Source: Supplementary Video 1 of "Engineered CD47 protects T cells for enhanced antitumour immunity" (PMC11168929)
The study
The authors combine engineered human T cells, including CAR T cells, with antibodies that block CD47, a surface protein that binds SIRPα on macrophages, and ask how the two treatments affect each other.

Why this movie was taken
It is part of the in vitro work on primary human macrophages cultured with primary human T cells. CD19-28ζ CAR T cells were incubated with the anti-CD47 antibody B6H12 for 20 min, washed, and embedded with macrophages in a 3D collagen matrix at 2 T cells per macrophage. Green: T cells (lipophilic dye DiO). Red: macrophages (lipophilic dye DiD). Blue: pHrodo Red, a pH-sensitive dye loaded into the T cells, brighter in acidic surroundings. Single panel, live confocal imaging (x, y, z, time). The clock at bottom right starts at 0:00:00 and appears to end near 4:35:50, about 5.3 min per frame. The scale bar label at bottom left is not legible enough to trust. No untreated control is shown.

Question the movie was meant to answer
How do antibody-treated T cells and macrophages behave towards each other over time, and where and when does the pHrodo signal change?

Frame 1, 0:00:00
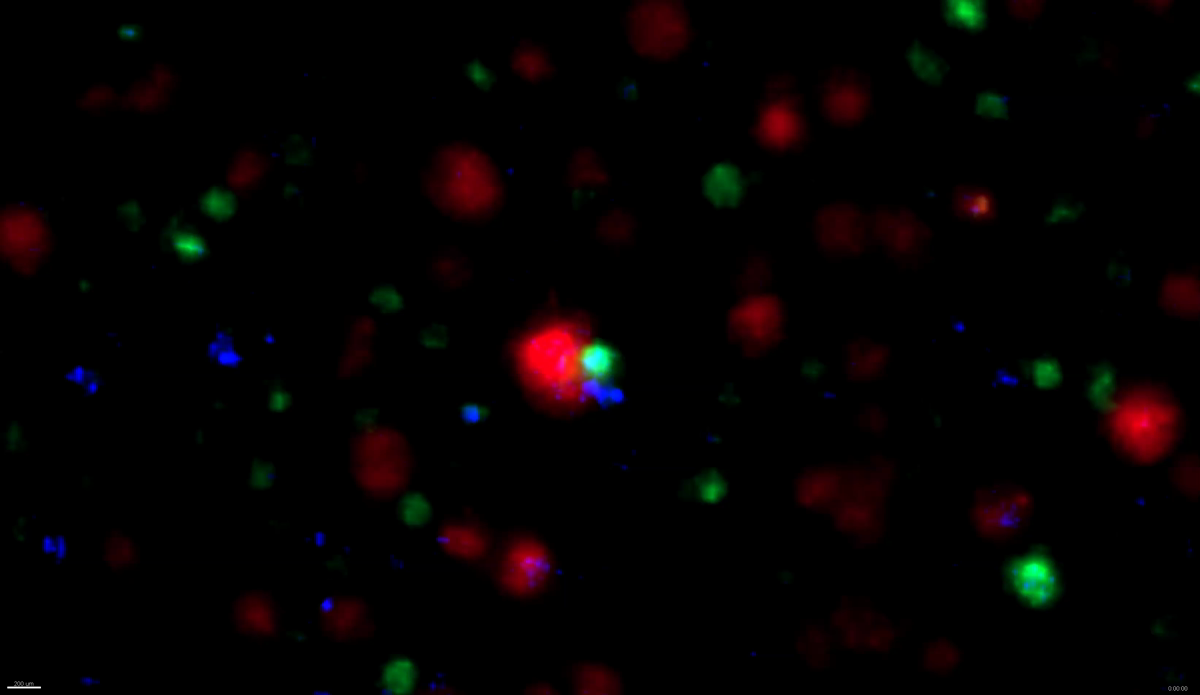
This culture puts CAR T cells, labelled with DiO and pHrodo, in collagen with DiD-labelled macrophages that can eat them. A macrophage normally spares a healthy cell partly because the cell's CD47 engages SIRPα, whose phosphatases (SHP-1/2) restrain the cytoskeletal machinery of engulfment. B6H12 covers CD47 on the T cells and blocks that signal; its Fc region might also engage macrophage Fc receptors, so lost inhibition and opsonisation cannot be separated here. If a T cell is swallowed, its phagosome should acidify as it matures and pHrodo should brighten inside the macrophage.

At the start, most T cells are separate, compact and low in pHrodo, scattered among larger, rounded macrophages. The central macrophage already touches a T cell, which still bulges from its side as a distinct DiO-bright body with some pHrodo signal, so this looks like contact or early capture, not completed uptake. A pHrodo-bright cluster with little DiO lies beside the pair, and small puncta overlap this macrophage and a few others, possibly from material eaten before imaging began. Similar clusters lie away from any visible macrophage, probably dye aggregates or dying-cell fragments, so pHrodo signal alone does not prove engulfment; it must appear or strengthen with a T cell inside a macrophage.

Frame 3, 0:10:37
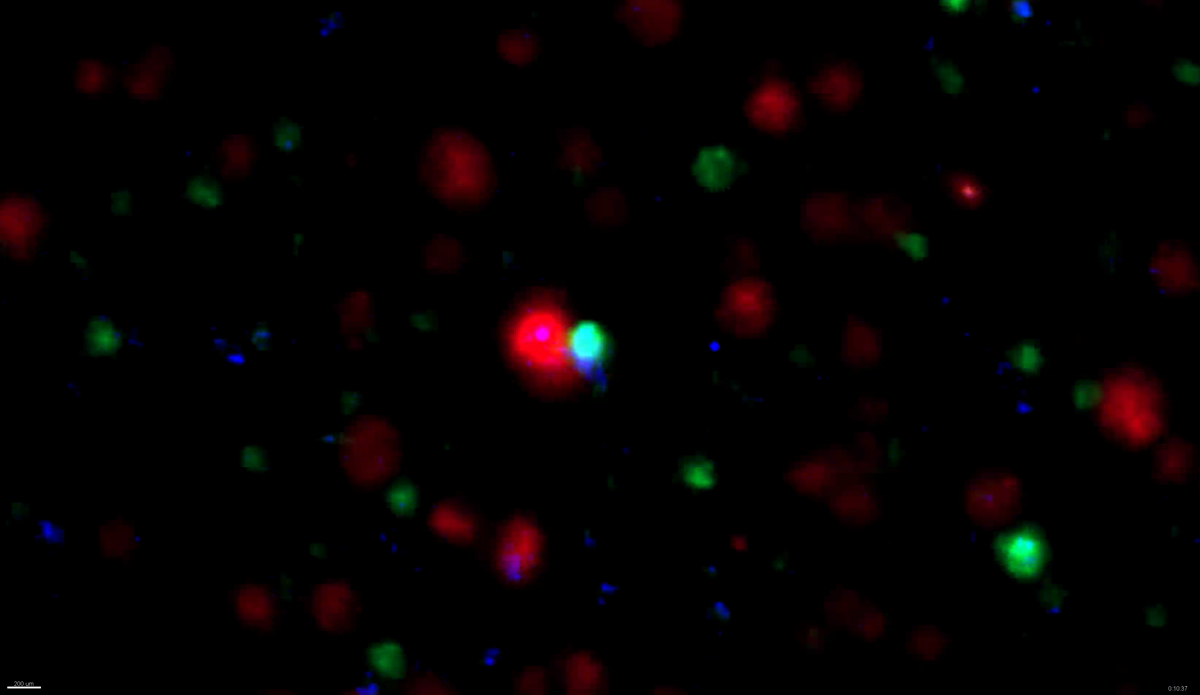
The central macrophage keeps hold of its T cell, and pHrodo over the T cell brightens by about half in ten minutes. The T cell may be becoming more acidic, since pHrodo spreads across much of its body and increasingly overlaps its DiO while it keeps a compact outline and still bulges from the macrophage's side. Part of the gain probably comes from elsewhere: the adjacent pHrodo-bright cluster shrinks and closes up against the T cell over the same minutes, and the pHrodo of the whole pair rises only slightly. A thin, poorly resolved macrophage cup could have closed and begun to acidify, but the protruding position fits equally well with a captured T cell that is stressed or dying and losing control of its own pH. Engulfment is therefore not yet shown.

A compact pHrodo spot now overlaps the middle of the macrophage. It may be a swallowed fragment or older cargo moving through the cell. Elsewhere macrophages largely hold position while several free T cells shift around them, and no other new capture is clear.

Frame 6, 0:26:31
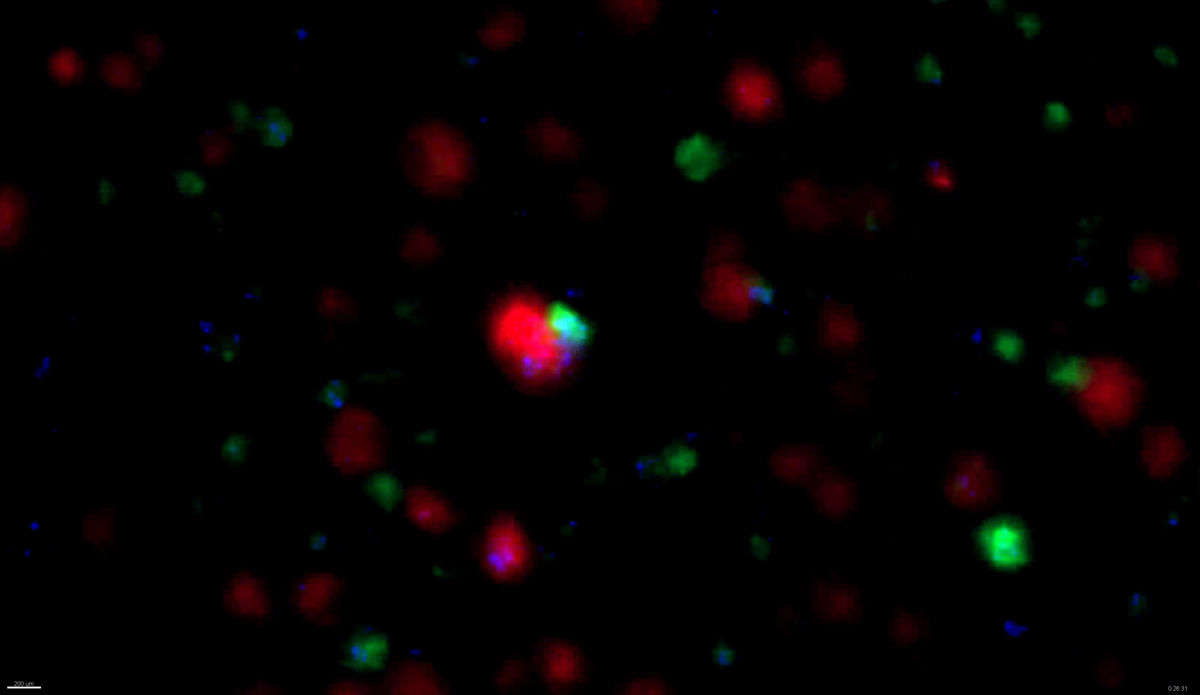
The central macrophage is spreading around its T cell rather than just holding it. Its body broadens beneath the T cell, which changes from a rounded bulge to a flattened body seated in the macrophage's flank. This fits an actin-driven phagocytic cup, although a broad adhesion would look similar and closure is not visible.

pHrodo no longer fills the T cell: the signal fades from one end and remains toward the other. That weakens my earlier suggestion that the whole cell was steadily acidifying. Meanwhile, the neighbouring pHrodo-bright cluster merges into the macrophage's outline, and several puncta collect in the part of the macrophage nearest it. The macrophage is probably taking up this material piecemeal into acidic compartments, whether cluster debris or bites of the T cell, though overlap in depth could mimic this.

A second macrophage nearby gains contact with a small DiO- and pHrodo-positive body, perhaps a dying cell or fragment. Another macrophage keeps its attached T cell, which stays low in pHrodo, so contact alone does not cause rapid acidification.

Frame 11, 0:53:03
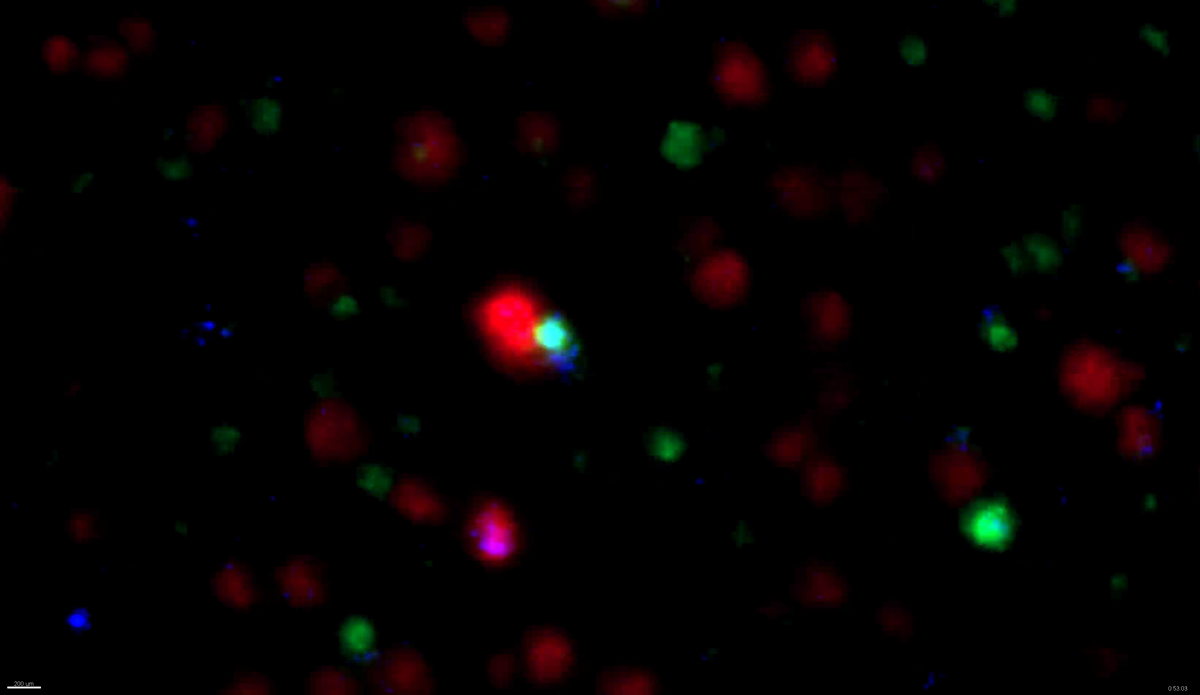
The central macrophage has not steadily closed over its T cell. The T cell first slides along its flank and sticks outward, which weakens my reading of a progressing cup, then is drawn back against the macrophage. By the end it is rounder but not smaller, sits in a notch at the macrophage's edge and is strongly positive for both DiO and pHrodo, while pHrodo-bright material trails outside. The macrophage is probably pulling with actomyosin on a T cell that is still largely in one piece; in other macrophages, myosin II adds force late in engulfment and helps close the cup (PMC8585483). A late-forming phagosome is possible, but enclosure is still not shown.

The macrophage below it carries pHrodo puncta that merge into a larger, brighter patch without DiO. Its pHrodo nearly doubles while its DiD rises by only about a quarter, so a shift in depth alone is unlikely; older cargo may be acidifying as phagosomes fuse with lysosomes.

Other contacts fail: the low-pHrodo T cell separates from its macrophage within about ten minutes, and the small body beside the second macrophage is gone even sooner. CD47 blockade therefore does not make every contact end in capture.

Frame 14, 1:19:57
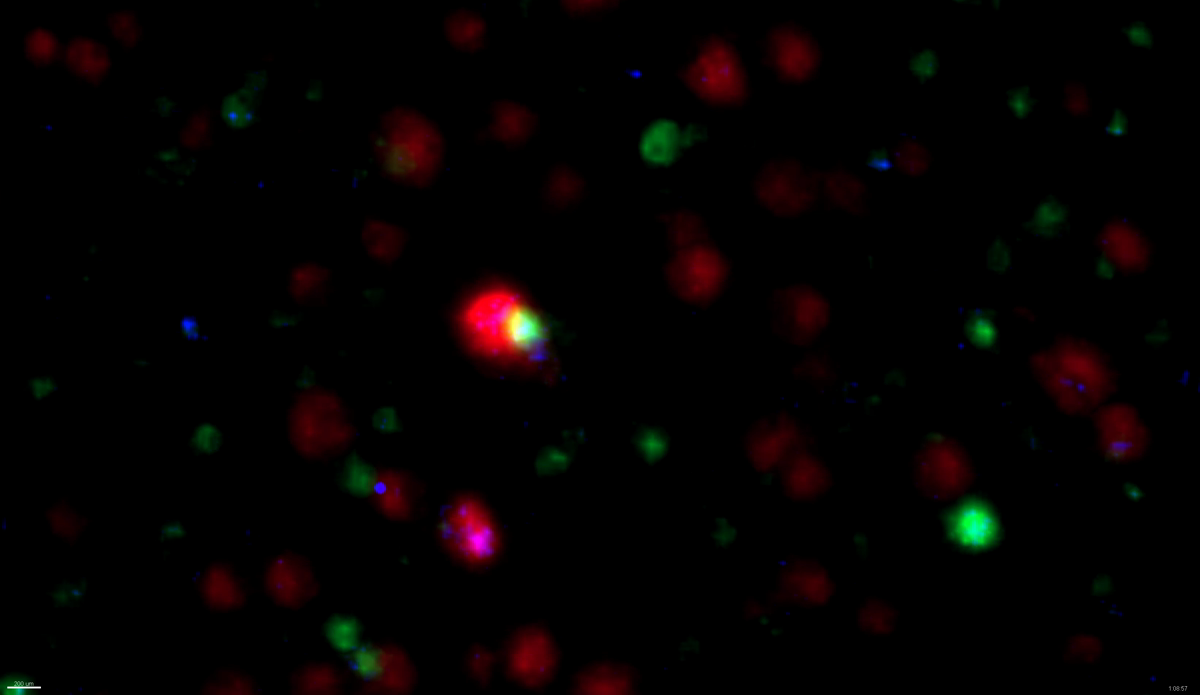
The central macrophage appears to draw its T cell further into its flank, the strongest sign of engulfment so far, though closure is still unproven. Over about 16 minutes (frame clock 1:08:57), the share of the T cell's DiO lying within the macrophage's DiD outline rises from under half to about three quarters, and faint DiD extends past the T cell's outer end, as if an actin-driven cup were advancing again. A T cell sliding over or under the macrophage would give the same overlap. pHrodo over the T cell fluctuates and falls by more than a third, the opposite of what a sealed, acidifying phagosome should do. The pHrodo-bright material outside shrinks while small puncta become scattered through the macrophage, which fits piecemeal uptake into separate acidic compartments.

In the macrophage below, the bright pHrodo patch breaks up into several puncta. This weakens my suggestion of phagosome fusion; the compartments had perhaps only clustered, or are now dividing as cargo is processed.

Elsewhere, a T cell with some pHrodo comes against a macrophage near the lower edge, a new contact. The large, DiO-bright T cell stays beside its macrophage without being drawn in, so blocking CD47 permits uptake without making it automatic.

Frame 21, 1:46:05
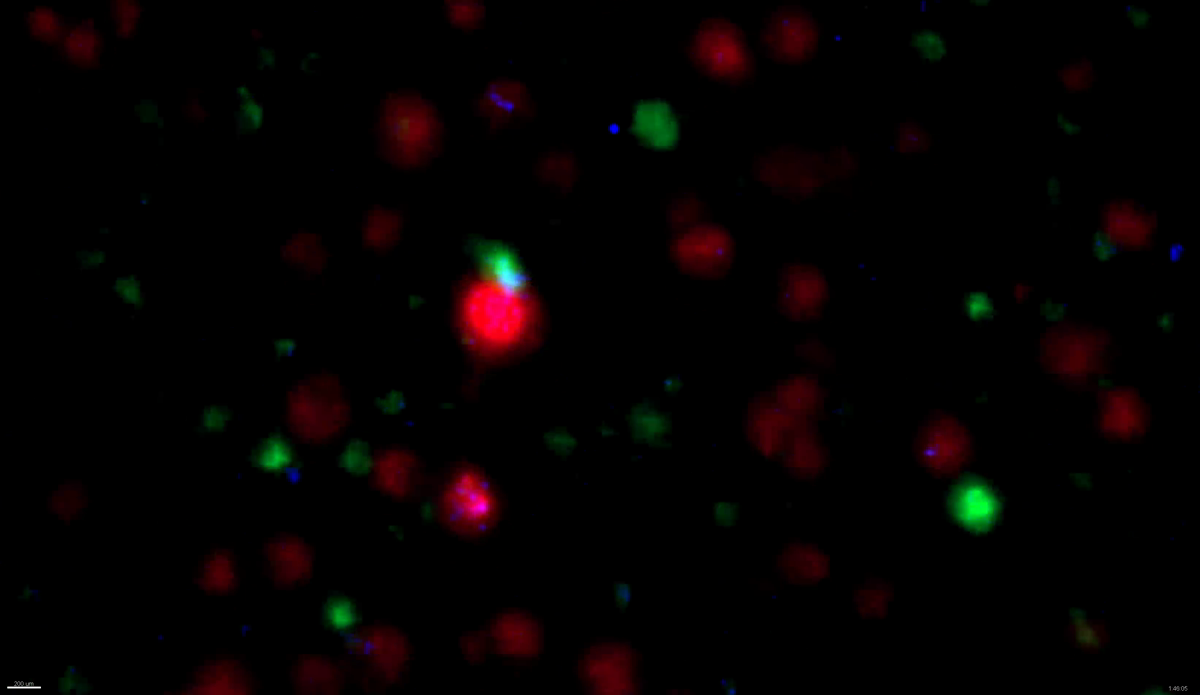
The central macrophage has not engulfed its T cell: the cell comes back out of the flank but stays attached. For most of this interval (about 37 minutes by the frame clock), the T cell remains seated with strong DiO/DiD overlap, edging along the surface. It then shifts within about one frame to protrude from another side, elongated, and most of the overlap disappears. The apparent enclosure in my last note was therefore no sealed phagosome: either an open cup let go, or the T cell had been lying over or under the macrophage. In other macrophages, a squeezed soft target is sometimes suddenly released before the cup closes (PMC8585483), and a pull by the T cell could add to this. pHrodo is now strongest at the attached end, from local acidification or adhering debris. The macrophage rounds up, with a thin DiD-positive tail opposite the T cell.

In the macrophage below, pHrodo gathers into one patch and disperses again, favouring reversible clustering of acidic compartments over fusion. The T cell touching the lower-edge macrophage soon loses contact. Toward the lower right, another T cell overlaps a small macrophage for about 16 minutes without gaining pHrodo, and two others stay beside macrophages without being drawn in.

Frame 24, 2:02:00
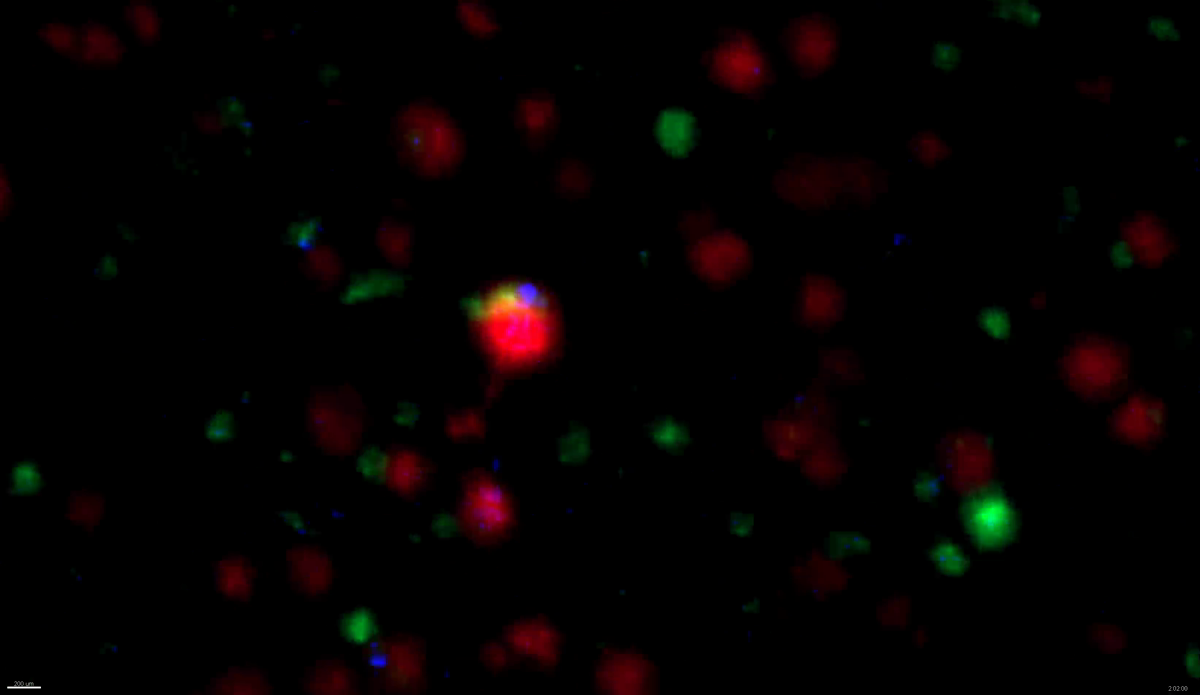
The central macrophage is drawing its T cell back in, and this time the T cell's two labels come apart. Over about 16 minutes, the protruding T cell flattens into the macrophage's rim. Its DiO spreads along the rim as its bright core dims, until most of it overlaps DiD and only a small DiO lobe is left outside. pHrodo, previously strongest at the attached end, condenses into a compact, DiO-poor spot within the macrophage's edge, so where DiO is strong pHrodo no longer is. This fits a renewed cup pulling in or tearing the T cell, with part of its contents now in an acidic compartment. Since the last apparent enclosure reversed, and the spot lies at the margin where debris could adhere, sealed uptake is still probable at best.

The macrophage's tail lengthens and ends in a growing DiD-positive knob, perhaps a trailing process still anchored in collagen, or a neighbouring fragment.

In the macrophage below, pHrodo gathers and spreads again. The T cell overlapping the small lower-right macrophage is gone within one frame, leaving no visible DiO there. Another T cell stays against a nearby macrophage throughout without brightening, so lasting contact still does not ensure acidification.

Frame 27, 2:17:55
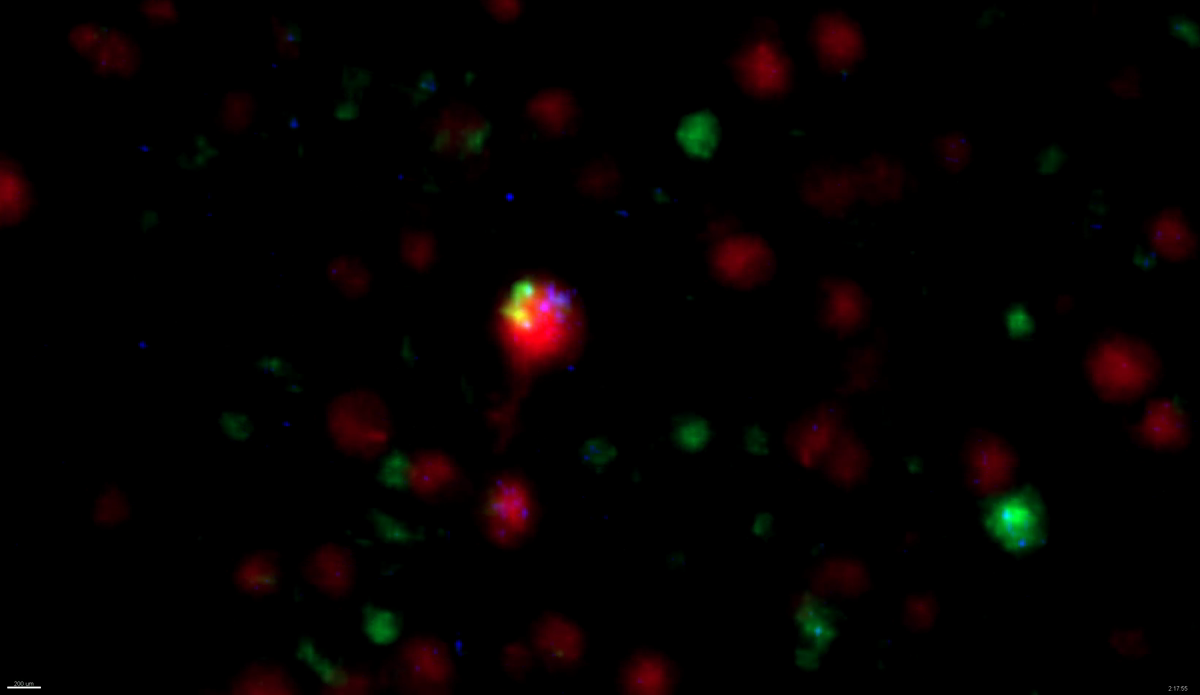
The central macrophage now appears to be breaking up its T cell rather than only holding it. The small DiO lobe left outside is pulled in within about five minutes, leaving a compact DiO-rich body at the rim. That body then splits into an outer lobe and a more DiD-overlapped inner one, and ends as a knobbly arc within the macrophage's outline. Meanwhile the pHrodo spot beside it loosens into several puncta. This fits fragmentation of the T cell, with pieces entering separate acidic compartments. Most DiO-rich material still has little pHrodo, so it is probably newly enclosed or still in an open cup; sealed uptake remains unproven.

The macrophage's tail stays continuous with its knob as the knob stretches into a thin, irregular strand, favouring a trailing process over a neighbouring fragment.

Elsewhere, a dimmed macrophage now has DiO patches on both sides, either new contact or overlap in depth. The T cell held by the lower-left macrophage stays intact and low in pHrodo.

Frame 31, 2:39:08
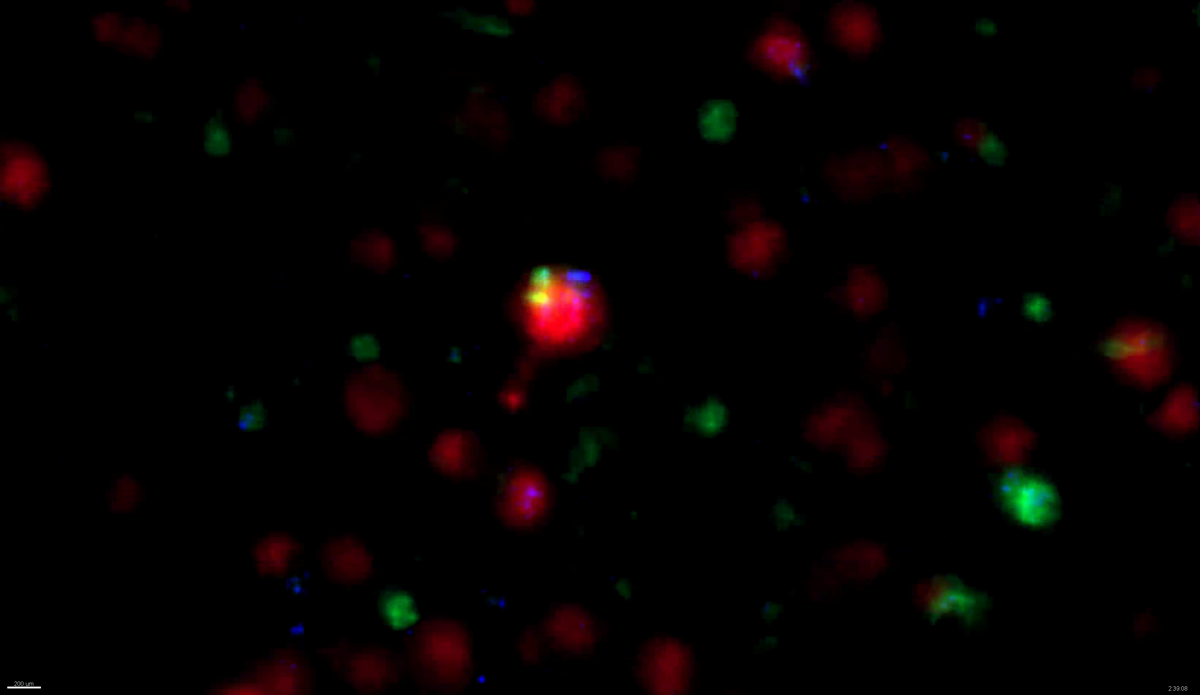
The central macrophage is now holding its T cell material rather than pulling in more. For about 21 minutes the DiO-rich material stays as two joined lobes at the rim, the inner one overlapping DiD more, so the breakup I described has not clearly advanced. pHrodo puncta beside the lobes gather into a compact bright spot at the macrophage's edge, while the lobes themselves stay mostly low in pHrodo. Acidic and non-acidic cargo thus remain separate, probably in different compartments or with the lobes still in an open cup. An earlier hold lasted longer and still reversed, so persistence does not prove sealing. The macrophage's tail shortens and its knob rounds into a small bead, consistent with retraction of a trailing process.

Elsewhere, the lower-left macrophage loses its T cell within one frame. Nearby, an elongated T cell borders a larger macrophage; a T cell then overlaps it and a compact one lies just outside, suggesting passing contact. The dimmed macrophage's DiO patches also disappear, while a DiO band newly crosses a macrophage farther right.

